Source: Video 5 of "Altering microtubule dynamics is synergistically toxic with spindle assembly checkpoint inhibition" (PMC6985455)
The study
The authors screen small molecules for compounds that act selectively on cultured human cells that are aneuploid or have chromosomal instability (CIN). They follow up SKI606 (bosutinib), an inhibitor of Src kinase, and test what it does to mitosis and to microtubules in several CIN and non-CIN cell lines.

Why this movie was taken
It is one of a set of live recordings of four cell lines with and without SKI606, used to measure microtubule plus-end growth in mitosis. This one shows HT29, a human colorectal cancer line with CIN, without SKI606 (the untreated member of the HT29 pair). The cells express EB3-GFP, which labels the growing plus-end tips of microtubules; it is the only marker, shown in greyscale. Single panel, 16 frames, each a maximum projection of a z-stack (the individual z-stacks were used for the measurements). Frame interval and scale are not stated, and no clock or scale bar is visible in the first and last frames.

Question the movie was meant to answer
How do microtubule plus ends move, and how fast do they grow, in a mitotic HT29 cell without the Src inhibitor?

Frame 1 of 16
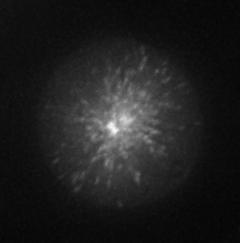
This mitotic HT29 cell is growing microtubules outward in nearly all directions from a paired centre. EB3 binds the stabilising cap of recently added tubulin at growing plus ends and comes off as that lattice matures, so each comet marks a microtubule that is polymerising; pausing or shrinking ones go unlabelled. Minus ends are normally gathered at the centrosomes, while plus ends explore the cytoplasm, capture kinetochores or reach the cortex as astral microtubules. In other CIN cancer cells, abnormally fast plus-end growth in mitosis has been linked to chromosome missegregation, and this untreated cell supplies the baseline for testing whether Src inhibition changes that growth.

The cell has the rounded outline typical of mitosis. Two bright EB3 foci lie close together at its middle, probably unseparated centrosomes with dense nucleation around them, and streaks aligned along radii extend from there, a few almost to the cortex. No bipolar spindle is evident. That fits early prometaphase or a monopolar spindle, which is often induced with Eg5 inhibitors for such growth assays, though no such treatment is stated here; a bipolar spindle seen nearly end-on could also look like this in projection. One frame gives the comets' orientation, not yet their speed.

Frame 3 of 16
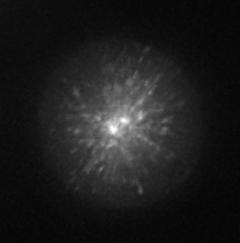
The growing microtubules are carrying their EB3 caps outward, so the radial streaks can now be read as plus ends elongating away from the centre. One well-isolated comet, out toward the cortex, moves further out in each successive frame, covering roughly 4% of the cell's diameter per step, and another on the opposite side also shifts outward. EB3 is not being transported as a fixed particle: in other work it exchanges rapidly, binding new lattice as tubulin is added and leaving older lattice behind. Without the frame interval, these steps give direction but not growth rate.

On one side, several comets now lie in file along a radial track, probably plus ends growing within a shared bundle. Elsewhere, some comets near the cortex have disappeared, which could mean pausing or catastrophe at the cell edge, though fading or crowding in projection could look the same. The two central foci persist without clear separation, so nucleation probably continues there while the spindle geometry holds.

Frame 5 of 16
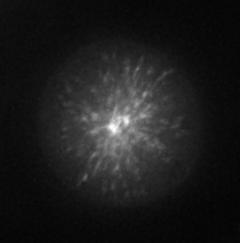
The microtubule array keeps renewing itself: plus ends reach the cell periphery and lose their caps while others set out from the centre. The foremost tip of the bundle-like track noted earlier has grown outward in both steps, by about 4% of the cell's diameter each time. Away from the centre and the edge, the comets as a population advance by about 3.5% per frame, so growth looks steady over this short span.

The isolated comet near the cortex dims sharply after one more step of about 4% and is no longer distinct, and another on the opposite side is also lost. The step did not shorten before the cap faded. Loss of the EB3 cap there is what pausing or catastrophe at the cortex would produce, though two examples cannot exclude fading.

At the centre, one focus now bears two short streaks, probably freshly nucleated microtubules leaving a centrosome. The two foci have not moved measurably apart, so the array stays radial rather than becoming visibly bipolar; a spindle viewed end-on remains possible.

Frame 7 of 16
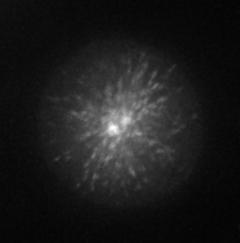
The cell keeps its radial array in place while the plus ends within it turn over. Toward the cortex, one bright comet in the sector beyond the brighter focus advances in both steps, by roughly 3–4% of the cell's diameter each, then dims near the edge. The leading tip of the bundle-like track on the opposite side also moves outward. These small steps resemble those measured earlier, which supports fairly steady growth, though projection hides movement in depth.

Behind these leaders, short comets now line up along several tracks, as expected if new microtubules keep growing outward. The two short streaks at the brighter focus give way to a ragged cluster of EB3 spots and then a compact focus, probably because those plus ends grew away.

The foci remain about a tenth of the cell's diameter apart. Comets are most conspicuous in the sectors along the line joining them, possibly a slight polarity, but no bipolar spindle has emerged.

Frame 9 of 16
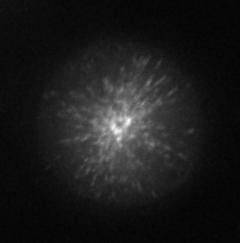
The cell keeps launching plus ends from its centre while its radial array holds, and the two central foci now look less like solid bodies than like clusters of growing tips. The brighter focus was compact, but by the end it has broken into several EB3 spots that form a V with its partner around a dim gap, and a short file of spots trails off to one side. Microtubules nucleated close together and growing away from the centrosomes would probably produce this, though overlap in projection could also reshape the cluster.

Near the cortex, one comet advances about 4% of the cell's diameter and then fades almost at the edge. Another, in a different sector, takes an outward step of similar size and remains distinct. Both match the earlier pace, so growth still looks steady across sectors.

The bright material spans about the same distance as before, so the foci show no sign of separating and no bipolar spindle is visible.

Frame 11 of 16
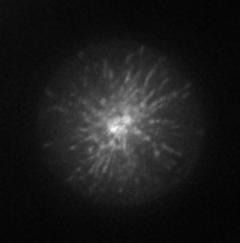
The cell is still remodelling the growing tips at its centre faster than it changes the geometry of the array. The V of EB3 closes into a small triangle around the dim gap. The gap then fills, leaving two broad lobes about 10% of the cell's diameter apart. This supports reading the centre as a shifting crowd of young plus ends around two nucleating sites, probably the centrosomes, although movement in depth could contribute.

Next to the lobes, new radial streaks and a file of spots now lead outward, probably successive plus ends leaving this crowd. One comet near the cortex advances about 4% of the cell's diameter, then only about 2.4%, while dimming almost to background. It may be slowing as its cap is lost at the edge, though bending along the rounded cortex would also shorten its projected step. In the most densely populated sector, the comets stand out as distinct radial streaks but are hardly longer than before. The pace across the middle of the cell also stays near 3.4% per frame, so nothing suggests that growth has sped up there. The spindle shows no sign of becoming bipolar.

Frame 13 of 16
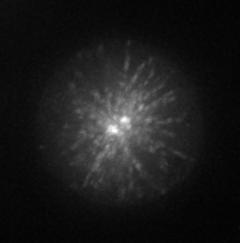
The cell still holds two closely spaced microtubule-organising centres, now easier to distinguish from the growing tips around them. The two lobes first blur into one elongated mass, then resolve into compact EB3 foci about 9% of the cell's diameter apart, their original spacing. The recurrence of that spacing tempers my earlier emphasis on shifting tips: two persistent sites, probably unseparated centrosomes, appear to underlie the changing crowd. Growth of plus ends out of the gap would reveal them, though a change in focus could sharpen them too.

Toward the cortex, one comet moves outward by about 4% of the cell's diameter and is then lost. A neighbour ahead of it advances about 3%, then hardly moves while dimming to a faint spot at the edge. Polymerisation may be slowing there before the cap is lost, but growth around the rounded cell's curve would also shorten its projected steps. The array remains radial.

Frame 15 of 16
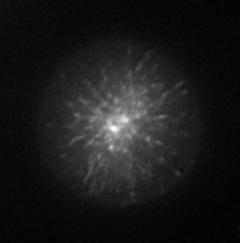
The two organising sites keep their place while the plus ends around them regroup again. EB3 links the foci into a ring around a dim gap, then gathers back into two unequal foci about 8–10% of the cell's diameter apart. The gap has now opened again, so it is probably a small space between the centrosomes that growing tips fill or leave. That and the near-constant spacing strengthen the case for two persistent nucleating sites.

Toward the cortex, two neighbouring comets advance together, by roughly 3–5% of the cell's diameter per step, and stay distinct near the edge. In another sector, one comet takes a larger step, then a much smaller one as it dims. Growth may slow near the cortex, although curvature in projection could shorten that step. A bright spot newly distinct beside the foci is probably a group of young tips or a comet seen end-on. No bipolar spindle has appeared.

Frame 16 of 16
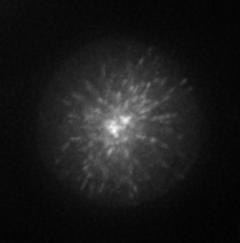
The cell ends the movie still sending plus ends outward from two unseparated organising sites. The two neighbouring comets near the cortex each advance another 4% of the cell's diameter, matching most earlier steps and showing that not every plus end slows at the edge. The bright one in another sector moves about 3% and dims almost to background as it loses its EB3 cap. The spot beside the foci has become a short radial streak slightly further out, which favours a young plus end growing away, perhaps seen more end-on before.

At the centre, the ring breaks up and both foci become lobed, probably as fresh tips emerge, yet they remain about 9% of the diameter apart. The study's companion recordings of three other untreated lines also show a radial array without two separated poles, which makes a spindle held monopolar on purpose more likely than a chance end-on view.

Over the whole movie the pace barely varied, at about 3.4% of the diameter per frame. If the cell is 16–20 µm wide, that is roughly 0.5–0.7 µm. Assuming growth of 10–20 µm/min, it would imply some 2–4 seconds per frame and a minute at most in all, too short for the lack of pole separation to prove an arrest by itself.

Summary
In this mitotic HT29 cell, microtubules grow outward from a paired centre, each polymerising plus end carrying a cap of EB3 that is lost when growth stops. The centre is probably two unseparated centrosomes nucleating new microtubules. From frame 1 to frame 16 the array stayed radial while its plus ends turned over: comets advanced towards the cortex, many dimmed or vanished near it, and others appeared closer in. Away from the centre and the edge, the comets as a population advanced by about 3.4% of the cell's diameter per frame, with almost no change through the movie; most individually followed comets moved 3–5%.

The central EB3 changed shape repeatedly: a V around a dim gap at frame 9, filled by frame 11, two compact foci at frame 13, a ring between 13 and 15, and lobed foci at frame 16. The foci nevertheless stayed about 8–10% of the diameter apart, suggesting two stable nucleating sites beneath a changing crowd of young tips. No bipolar spindle appeared. Times are frame numbers only, because the interval is unknown.

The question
The movie answers this partly. It clearly shows that plus ends grow radially outward, at a similar projected pace all round the cell (3.2–3.6% of the diameter per frame in each sixth of it); the isolated comets in frames 1–4, 5–7, 9–11 and 15–16 show this best. Some steps shortened near the cortex (9–15), which could be slower growth or the curve of the rounded cell. Absolute speed cannot be obtained without scale and interval. My figure of 2–4 seconds per frame assumed a speed, so it is not a measurement. Projection also shortens steps taken in depth. One untreated cell cannot show what Src inhibition does, nor whether CIN cells differ from non-CIN cells. In the companion movie of an SKI606-treated HT29 cell the same measure gives about 3.0% per frame, but that is one cell each, and a shared scale and interval are not stated.

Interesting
1. The two foci never separate. The cell could be in early prometaphase, blocked as a monopolar spindle, or seen near its spindle axis. The companion movies of untreated RPE1, HCT116 and SW620 cells, and of treated HT29, are radial too. A deliberate monopolar preparation, such as Eg5 inhibition, which blocks pole separation (PMC5509784), is therefore the likeliest reading, though none is stated. I am sure of the spacing and moderately confident of the cause. Centrosome and DNA markers, longer imaging and the treatment record would decide.

2. Comets are densest in the sectors along the line joining the foci, with roughly one and a half to two times the EB3 comet signal of the sectors at right angles, and some follow one another in file (frames 3, 7 and 13). Shared bundles or branching from existing microtubules could guide them. Confidence is good for the pattern and low for the mechanism. Whole-microtubule labelling and augmin depletion would test it.

3. Several comets dim, and a few slow, near the cortex, while two neighbours kept full steps almost to the edge (frames 13–16). Contact may trigger pausing or catastrophe, limiting astral length. Confidence is low, since few comets were followed and curvature or focus could mimic this. Tracking in 3D with a membrane marker and tubulin label would distinguish them.

